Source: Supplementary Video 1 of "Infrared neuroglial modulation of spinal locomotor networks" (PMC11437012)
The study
The authors deliver pulsed 1470 nm infrared light through a 105 µm optical fibre to the surface of acute lumbar spinal cord slices (L1–L2, 325 µm thick) from postnatal CD-1 mice (P12–19), and record calcium in astrocytes and neurons with a two-photon microscope.

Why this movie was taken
It is an example of a single infrared pulse train (100 pulses of 250 µs at 200 Hz, 500 ms in total) at 0.72 J/cm²; the other single-train recordings used 0.40–0.66 J/cm². The dose is identified from the caption and file order; no label in the frames confirms it. AAVs injected at birth express GCaMP6f in astrocytes (green) and jRGECO1a in neurons (red); both sensors brighten when calcium rises. One merged two-colour panel of a single optical plane, in the ventro-medial part of the slice according to the paper. Recordings were made at about 30 Hz, with infrared starting 10 s after the recording begins; playback is sped up 2x. No clock is printed. Scale bar 100 µm.

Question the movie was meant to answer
How, if at all, does fluorescence in astrocytes and neurons change over time after one infrared pulse train at this energy density?

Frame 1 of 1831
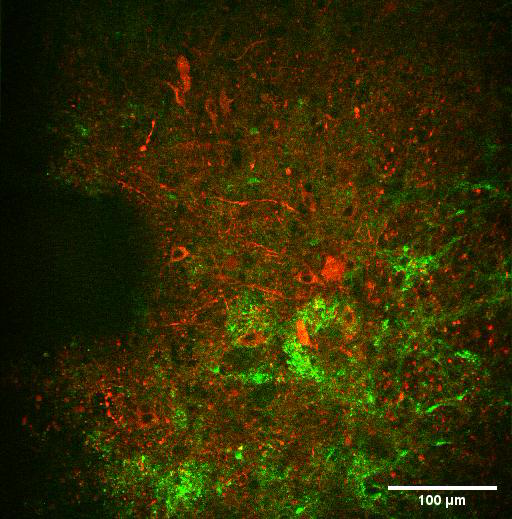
The slice is at rest, about 10 s before the infrared pulses, with astrocytes and neurons sharing one plane of ventro-medial cord. Astrocytes carrying GCaMP6f spread bushy territories of fine processes, several wrapped around neuronal cell bodies. From other work, these processes clear glutamate and potassium, and their calcium rises over seconds through IP3-driven release from the endoplasmic reticulum and entry across the membrane. Neurons carrying jRGECO1a appear as somata, some with a sensor-poor nucleus, and as thin neurites; their calcium normally enters through voltage-gated channels during firing. Toward one side, elongated astrocyte processes lie among dots of jRGECO1a that are probably axons cut across, suggesting white matter.

The blunt dark notch, roughly 130 µm wide, is probably the fibre or its shadow, so tissue beside it should receive most light. Water absorbs 1470 nm strongly, so the pulses should heat cells briefly; the test is whether that raises calcium, in which cell type, and for how long.

Resting signal is patchy: a few astrocyte territories and somata are bright, most tissue dim. One frame cannot separate high calcium from strong sensor expression. Somata filled through the nucleus may be calcium-loaded or stressed, so later changes must be judged against each cell's own baseline.

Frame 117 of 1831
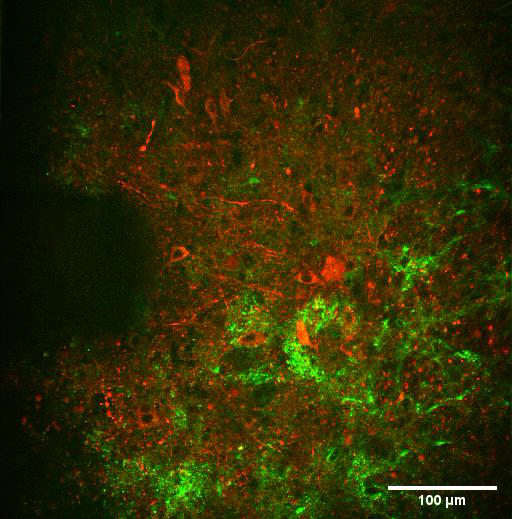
Before any infrared, astrocytes are already changing calcium locally and on their own. About 4 s into the recording, with the pulses still roughly 6 s away, a thin astrocyte process at the edge of the white-matter-like region has gone from barely visible to bright over the last second or two, and part of the bushy territory nearest the notch has also strengthened. A compact bright patch beneath that territory and a small spot deeper in the tissue have meanwhile faded. Opposite changes in neighbouring compartments suggest spontaneous microdomain signals, which in other astrocytes arise from local store release or membrane entry, rather than one shared drive. A slight focus shift could contribute, since a few fine neurites also look different.

Neuronal somata show no clear jRGECO1a transient, and the brightest, nucleus-filled ones stay bright, which fits a lasting calcium load or strong expression better than brief firing. An infrared response must therefore exceed this patchy astrocyte background.

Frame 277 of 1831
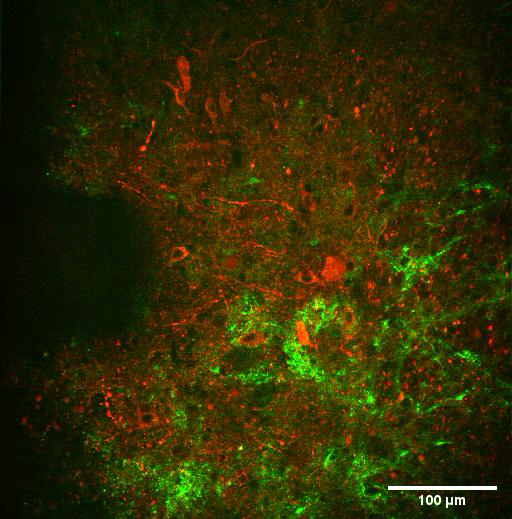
Astrocytes are still running their own local calcium signals, about a second before the pulses are due. The thin process that lit up earlier beside the white-matter-like region stays bright until roughly 6 s, then fades over the next 2–3 s, while the thicker node at its end remains bright. This rise and fall, confined to one branch with its neighbours in place, strengthens the reading of a spontaneous microdomain transient and makes a focus shift less likely. Calcium probably entered or was released within that branch, then was cleared by pumps without spreading through the cell. A short process deeper in the tissue has meanwhile brightened modestly, again without its neighbours following.

The bushy territories around neurons keep nearly the same GCaMP6f signal, and neuronal somata show no clear jRGECO1a transient. The baseline is therefore quiet neurons with sparse, seconds-long astrocyte events, against which a synchronous infrared response should stand out.

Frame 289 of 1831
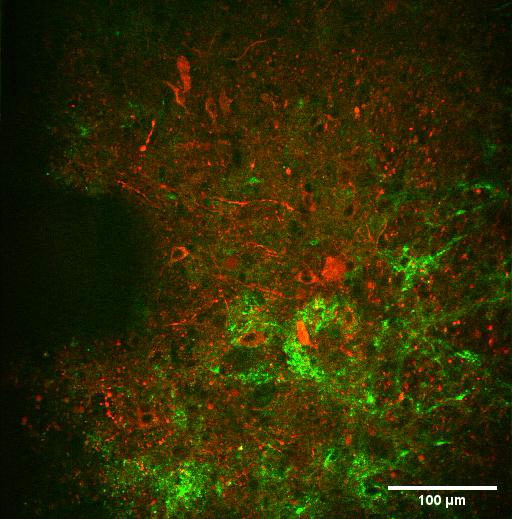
Neurons and astrocytes lose fluorescence together as the infrared train enters the displayed signal, with no calcium rise in either. Each displayed frame averages about 1.7 s of recording on both sides, so this one already includes a train that begins near 10.8 s and lasts about 0.5 s. Over 0.4 s, jRGECO1a falls by about 3–4% and GCaMP6f by about 2% around the centre of the field, well above frame-to-frame variation. Allowing for the average, the true loss during the train is roughly a quarter for jRGECO1a and a tenth for GCaMP6f.

The jRGECO1a loss is nearly 30% beside the notch and about half that some 300 µm away, and it includes somata, neurites and neuropil alike. That gradient fits heat better than a real calcium fall in every cell. In other work, warming dims GCaMP6f in brain slices (PMC10871046), and 1470 nm pulses give negative fluorescence deflections through thermal lensing (PMC13481085); slight tissue expansion could also contribute.

The dip therefore probably dates the pulses, and any calcium response must be judged against it.

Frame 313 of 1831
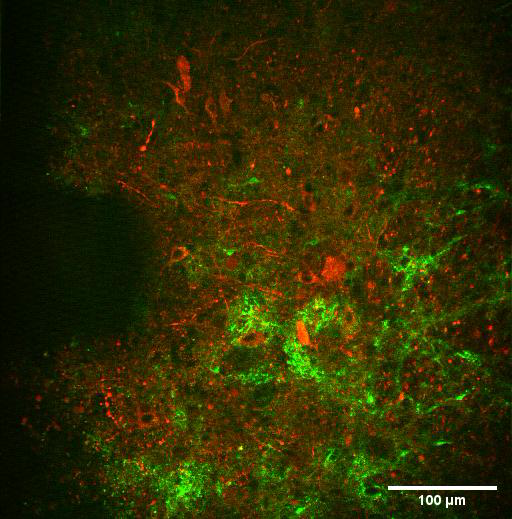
Astrocytes nearest the notch raise calcium within about half a second of the end of the train, the first clear response to the infrared. Over 0.8 s, displayed GCaMP6f climbs about 20% in the bushy territory capping the ring-shaped neuron and about 60% in a small patch nearer the notch, with a diffuse rise around both. The climb looks gradual because each frame averages over 3 s; the territory probably comes close to its peak, nearly double baseline, only 0.5 s after the pulses. A thin process farther away has barely started, and astrocytes in the white-matter-like region hardly change.

Several sites rising together, on the side that should be warmed most, fit a shared drive better than the earlier single-branch transients. In other cells, infrared heating raises IP3 and releases calcium from the endoplasmic reticulum, and heat-sensitive channels can admit more (PMC13481085); these frames cannot separate the two. Warming dims the sensor, so it cannot explain the gain.

Neuronal somata and neurites stay about 4–9% below their earlier jRGECO1a level because the dip during the train remains in the average. None rises, so strong neuronal firing is not evident as the trigger.

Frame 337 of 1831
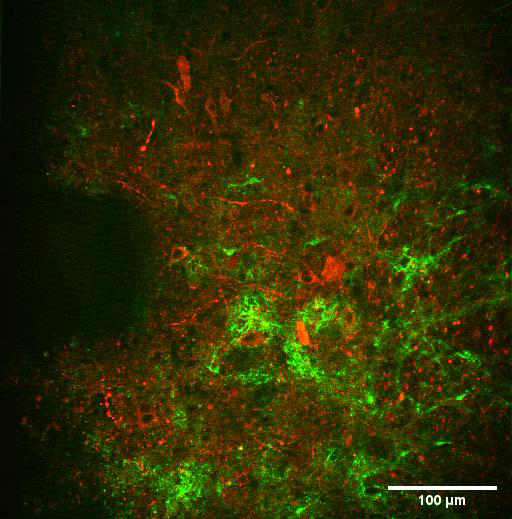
Astrocyte sites farther from the notch now join the response, about a second after those beside it. Over 0.8 s, displayed GCaMP6f in the curved process beside the large dark oval goes from 2% to about 20% above baseline, and in a thin process farther away from 6% to nearly 40%. The short process by the long upper neurite lengthens, and fine processes on the white-matter-like side brighten. The territory capping the ring-shaped neuron also looks stronger, partly because more of its response has entered the average.

Allowing for that average, most sites within about 130 µm of the notch reach half their rise some 0.7 s after the train starts, and sites 150–235 µm away after about 1.3–1.8 s. An outward progression on the order of 100 µm per second is too slow for heat alone, which should cross such distances within tens of milliseconds. It probably reflects signalling between astrocytes, by ATP or gap junctions, although cells warmed less may simply respond later.

The territory around the neighbouring neuron and the star-shaped astrocyte gain only a few per cent so far. Neurons keep the uniform jRGECO1a deficit left by the train and show no rise.

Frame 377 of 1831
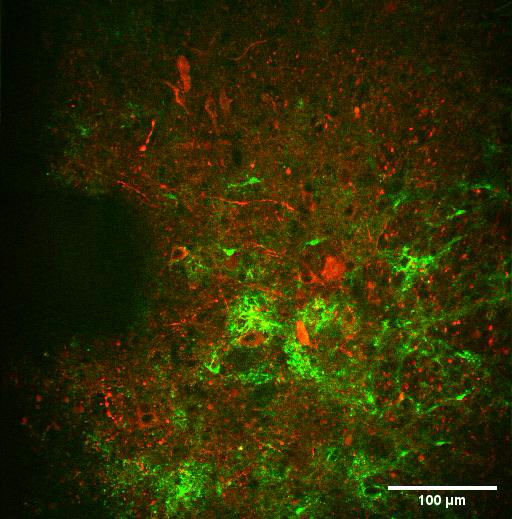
Astrocyte calcium keeps spreading outward while the cells nearest the notch are probably already past their peak. Displayed GCaMP6f in the territory capping the ring-shaped neuron rises only from about 40% to 50% above baseline, which looks like a plateau. Each frame, however, averages over 3 s, about as long as the response itself. Allowing for this, the territory's calcium falls to about half its peak gain roughly 2.5 s after the pulses, so no prolonged balance between release and pumping is needed.

Growth is now relatively greater farther out. The curved process beside the dark oval reaches about 34% above baseline and the distant thin process about 60%, while the star-shaped astrocyte doubles its small gain to 11% and several compact sites on the white-matter-like side brighten. Later onset at these sites strengthens the reading of spread between astrocytes, although weaker warming could still slow them.

Neuronal somata, neurites and neuropil remain 4–9% below their resting jRGECO1a level as long as the train stays in the average. The loss is uniform and shows no rise hidden in one group of cells, so there is again no sign of firing.

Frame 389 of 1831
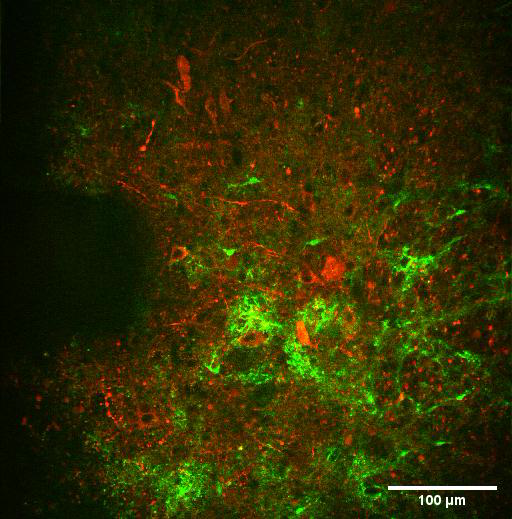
Neurons recover their resting brightness as the train leaves the displayed average. Over 0.4 s, jRGECO1a in somata, neurites and neuropil rises about 2–6% together, almost back to its level before the pulses and not above it. The return mirrors the earlier loss in size and speed, so it marks the end of thermal dimming, not a burst of firing. Diffuse GCaMP6f gains about 2% for the same reason.

Astrocytes near the notch show their largest displayed signal at this point, about 50% above baseline in the territory capping the ring-shaped neuron, because the average now holds most of the response and little of the dimmed train. Their own change in this interval is slight, and no new process joins near the notch, while the star-shaped astrocyte and some white-matter-like sites edge upward.

The apparent plateau therefore says little about how calcium entry, release and pumping are balanced. The clearer result is a contrast between cell types: once thermal dimming is set aside, astrocyte calcium is plainly raised while neuronal jRGECO1a only returns to rest.

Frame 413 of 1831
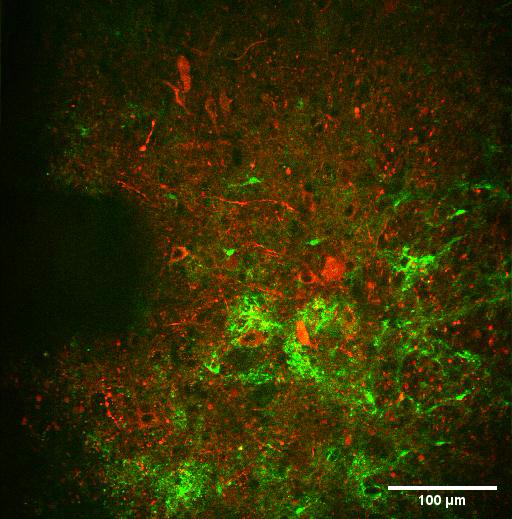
Astrocytes near the notch are lowering calcium, about 2.5 s after the pulses. Over 0.8 s, displayed GCaMP6f in the territory capping the ring-shaped neuron falls from about 52% to 38% above baseline, and the small patches and short processes nearer the notch dim with it. The curved process beside the dark oval and the distant thin process hold nearly steady, and the star-shaped astrocyte stays near its highest level. Pumps have probably cleared most of the calcium where it rose first, whereas sites that joined later are still near their peak.

A compact astrocyte node below the neighbouring territory, unchanged through the early response, now brightens by about 10%. Its late start, far from the notch, fits signalling that continues outward after the heat has gone, although a spontaneous event cannot be excluded.

Neurons regain the last per cent or two of jRGECO1a lost during the train. The small neuron beside the large bright soma shows a clearer rim as it does so, but it only returns to its earlier level. This is recovery from thermal dimming, not firing, and it makes a focus shift an unnecessary explanation for the astrocyte decline.

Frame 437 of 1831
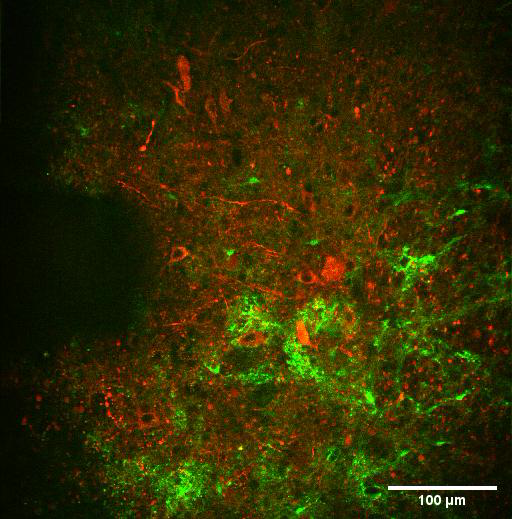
Astrocytes that responded to the infrared are clearing calcium across the field, about 3 s after the pulses. Over 0.8 s, displayed GCaMP6f in the territory capping the ring-shaped neuron falls from about 38% to 21% above baseline, and its core branches dim along with the fine outer processes. The later sites now follow: the curved process beside the dark oval drops from 33% to 20% and the distant thin process from 56% to 26%. Decline in the order of onset favours real clearance, with pumps outpacing release or entry, over a general loss of signal.

Not every compartment takes part. The star-shaped astrocyte stays about 13% above baseline, and the compact node below the neighbouring territory keeps rising, from 15% to 25%. Slow, late calcium at these distant sites may depend on messengers from the cells that responded first, but nothing here reports them.

Neuronal somata and neurites sit within about 1–2% of their resting jRGECO1a level, with no shared rise. The thermal dip has left the average, so the lack of a neuronal response is easier to see here than during the train.

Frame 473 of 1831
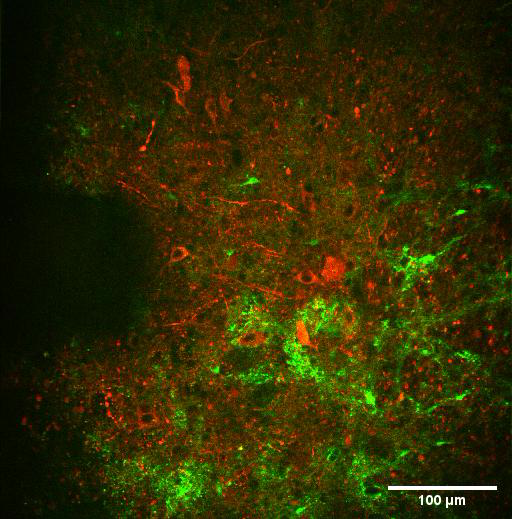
Astrocytes near the notch have returned most of their added calcium, about 4 to 5 s after the pulses. Over 1.2 s, GCaMP6f in the territory capping the ring-shaped neuron falls from 21% to about 5% above baseline, leaving its branches more broken up. The thick end of the curved process beside the dark oval shrinks to a small spot, the distant thin process fades to near rest, and the small patch nearer the notch loses about half its gain. Pumps are probably still clearing calcium mainly where it rose, since the neighbouring territory changes little and the star-shaped astrocyte loses only a few per cent.

Two compartments do the opposite. The short process beside the long upper neurite, which had lit with the shared response and was fading, brightens again. The compact node below the neighbouring territory climbs from 25% to 34% above baseline. Either may be a delayed response, through store release or signals from neighbouring astrocytes, or a local spontaneous event like those before the pulses; one recording cannot separate these.

Neurons stay at their resting jRGECO1a level and show no shared rise that would suggest firing.

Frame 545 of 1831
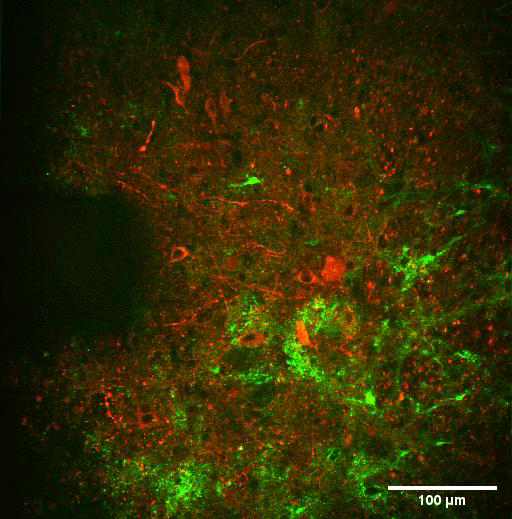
Astrocytes near the notch reach or slip slightly below their level before the pulses, about 7 s after the train. Over 2.4 s, GCaMP6f in the territory capping the ring-shaped neuron goes from 5% above baseline to about 3% below it, with sparse branches still lit, and the small patch nearer the notch falls from 36% to 8%. The curved process beside the dark oval is back at rest. A fast rise followed by a slowing, nearly complete decline fits pumps whose work tapers as calcium nears its resting level, and shows no sustained load in these cells.

The short process beside the long upper neurite behaves differently: it brightens to about 50% above baseline and lengthens over the first second, then stays bright. Calcium held in one branch suggests continued local release or entry, although its link to the infrared remains unclear. The compact node below the neighbouring territory stops rising and holds about 30–35% above baseline, while the star-shaped astrocyte drifts down from 10% to 5%, a slower recovery than near the notch.

Neuronal jRGECO1a remains flat across somata and neurites.

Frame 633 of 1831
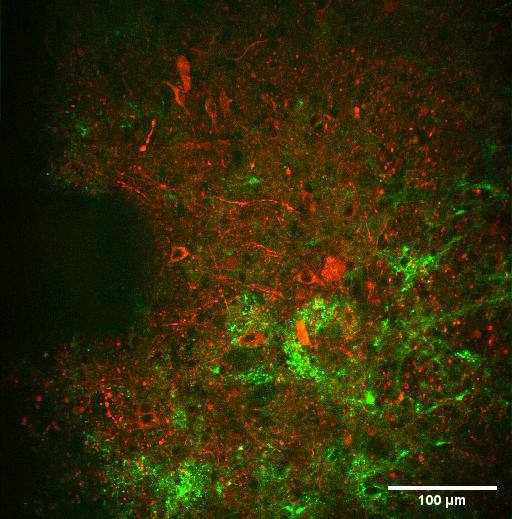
The short astrocyte process beside the long upper neurite is ending its calcium event, about 10 s after the pulses. GCaMP6f there stays bright for the first half second, then falls from 50% to about 5% above baseline over the next 2 s or so, with the extended part disappearing before the thicker end. Pumps probably clear the thin, high-surface part first. The event looks about 4 s long, though averaging over 3 s blurs its edges. Its confinement to one branch resembles the transient before the pulses, which favours a spontaneous origin, although a delayed response remains possible.

The star-shaped astrocyte completes a gradual return to baseline in its body and the long process toward the white-matter-like side. Its small gain therefore lasted several seconds longer than the response beside the notch. The compact node below the neighbouring territory also begins to clear, from about 30% to 20% above baseline. These slow recoveries suggest prolonged low-level release or entry in distant astrocytes, or weaker pumping.

The territory capping the ring-shaped neuron stays near its resting level apart from a small gain at its top, and neurons show no shared jRGECO1a transient.

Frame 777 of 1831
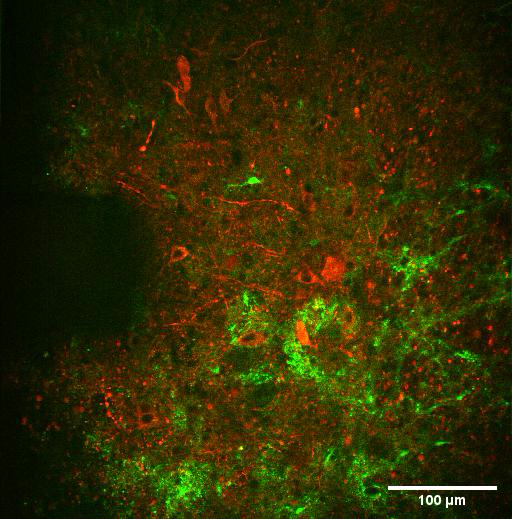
Astrocytes near the notch are again making local calcium signals, about 15 s after the pulses. The short process beside the long upper neurite, which had shrunk to a spot, refills: GCaMP6f rises in its thick end and then in its extension between roughly 1.5 and 3 s into the interval, and both stay lit. This is its third rise, counting the one it shared with its neighbours, and no further train is scheduled. Stores there have probably refilled and released again, or entry has resumed, which favours a spontaneous origin, although lasting sensitisation by the infrared cannot be excluded.

Branches at the top of the territory capping the ring-shaped neuron brighten steadily throughout, from about 2% to 30% above baseline, while the rest of that territory stays near rest. This is a slow signal in a few branches, unlike the whole-territory rise after the pulses.

The compact node below the neighbouring territory finishes clearing and returns to baseline, more than 10 s after the cells beside the notch began to recover. These opposing changes resemble the patchy baseline more than the shared rise, and no jRGECO1a transient suggests neuronal firing.

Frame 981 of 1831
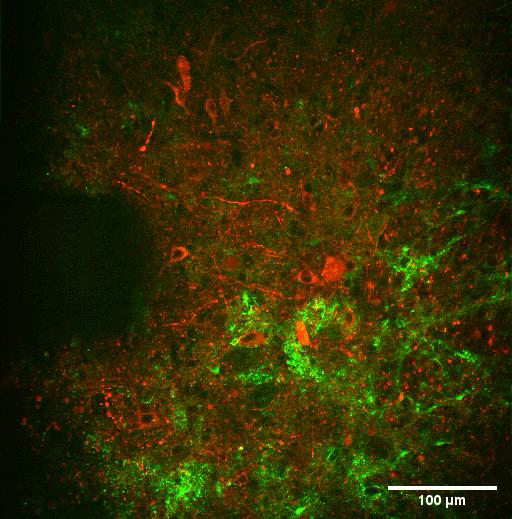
Astrocytes have gone back to local, independent calcium signals, now about 22 s after the nominal end of the pulses. The short process beside the long upper neurite ends its second event: its thin extension disappears within about 1 s, and by just over 2 s its thick end has shrunk to a faint spot that then stays low. This repeats the earlier order of loss and lasts a similar few seconds, which fits cycles of release or entry followed by pump clearance, and further favours a spontaneous origin.

The territory capping the ring-shaped neuron stays lit, with a slightly fuller, diffuse GCaMP6f signal around the soma, so its calcium may be drifting up again without a new scheduled train. The small soma beside the large one, a faint round soma and some fine neurites also look clearer, so plane drift could explain that gain. The star-shaped astrocyte holds steady, and neurons show no shared jRGECO1a transient.

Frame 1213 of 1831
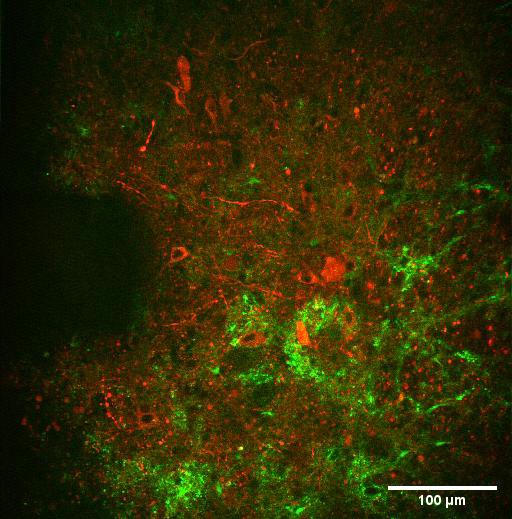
Astrocytes are still generating calcium signals one branch at a time, now about 29 s after the pulses. A short process in the neuropil below the two dark ovals stays at rest for most of the interval, then fills with GCaMP6f over its last 2 to 3 s, reaching about 35% above baseline without its neighbours joining in. Onset at a new site this late fits spontaneous local release or entry better than a direct effect of heat, which should have dissipated by now.

In the territory capping the ring-shaped neuron, calcium is easing: its bright upper branches fall from about 35% to 13% above baseline, and the gain in its middle disappears. No second shared rise has therefore followed the earlier drift upward. A distant process on the white-matter-like side gains some 10% and then eases, and another there starts to brighten near the end.

The star-shaped astrocyte holds, and neuronal somata and neurites show no shared jRGECO1a transient. Such independent timing in separate branches is what unsynchronised microdomains would give, each filling and being pumped out on its own.

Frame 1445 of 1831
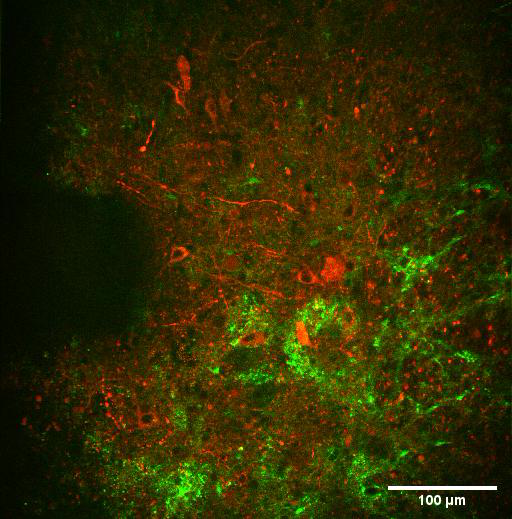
Astrocytes are ending two of their late local calcium signals and starting a few small new ones, with no second shared response, about 37 s after the pulses. The short process below the two dark ovals begins to dim within a second, loses roughly two thirds of its GCaMP6f gain by about 2 s and is back at rest by 3 s. Filling and then emptying in one branch matches the earlier isolated transients, so pumps probably overtook local release or entry there; averaging over 3 s blurs its true length.

The long process at the white-matter-like edge first brightens further, to about 15% above baseline over the opening 2 to 3 s, then fades gradually to its resting level. Upper branches in the territory capping the ring-shaped neuron also return to rest. Meanwhile, a compact patch above the large bright soma and two small spots below the dark ovals brighten, each alone.

The star-shaped astrocyte holds, and the lower lobe of the neighbouring territory continues a slow loss of a few per cent. Neurons show no shared jRGECO1a transient.

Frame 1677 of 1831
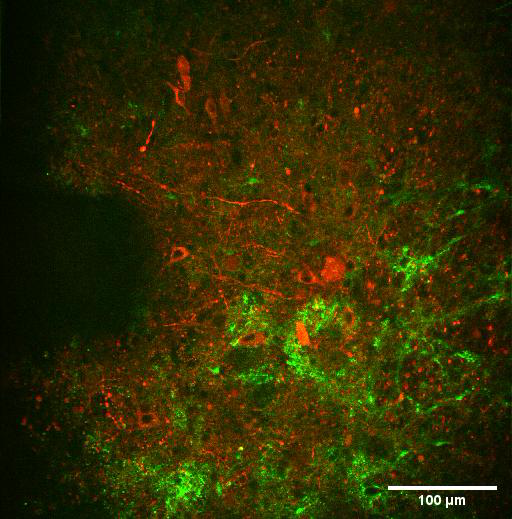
Astrocytes stay in their patchy late state, with no new shared calcium rise about 45 s after the pulses. Over nearly 8 s, branches at the top of the territory capping the ring-shaped neuron stay near rest until the last 2 to 3 s, then brighten by about 15%, a renewed local signal where an earlier one had faded. A process on the white-matter-like side grows slowly from 10% to nearly 20% above baseline, while the compact patch above the large bright soma fades within about 3 s. The curved process beside the dark oval and the star-shaped astrocyte hold. Such unsynchronised changes probably reflect local release, entry and pump clearance rather than lingering heat.

The lower lobe of the neighbouring territory keeps losing signal slowly, now about 14% below its starting level. Other territories do not share this, so it may be a gradual calcium fall there or slow tissue movement.

Neurons show no shared jRGECO1a transient, and the small soma beside the large one keeps its dark nucleus. The nucleus-filled somata also stay bright without visibly spreading or multiplying, so the frames show no sign of progressive calcium overload after this pulse train.

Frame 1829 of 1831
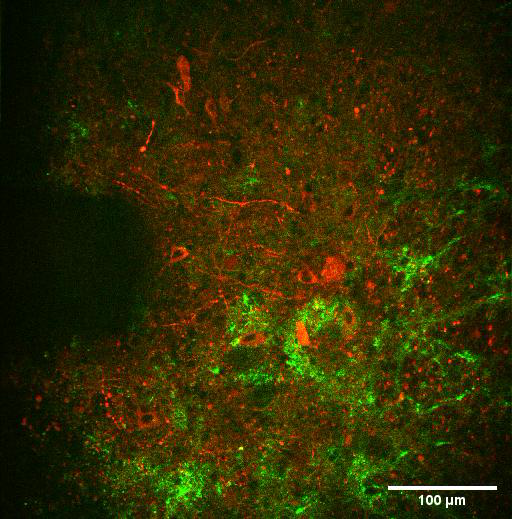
Astrocytes end the recording in the same patchy state, about 50 s after the pulses, with no second shared calcium rise. Over the last 5 s, branches at the top of the territory capping the ring-shaped neuron continue to brighten, from about 15% to 27% above baseline, while the territory as a whole stays near its resting level. The star-shaped astrocyte holds. The lower lobe of the neighbouring territory ends about 16% below where it began, a slow loss that its upper part and other territories do not share.

Across the movie, the best candidate infrared response is the rise in astrocytes near the notch. Allowing for the averaging of frames, it peaked about half a second after the train, reached sites 150–235 µm away roughly a second later, and mostly cleared within 5 s; the star-shaped astrocyte and one node took longer. Heat-triggered store release or entry, and spread by ATP or gap junctions, remain guesses.

Neurons dimmed briefly with the train and then returned to rest without a shared jRGECO1a rise, although a few spikes could escape this sensor. The nucleus-filled somata, already bright before the pulses, stay so without visible spread.

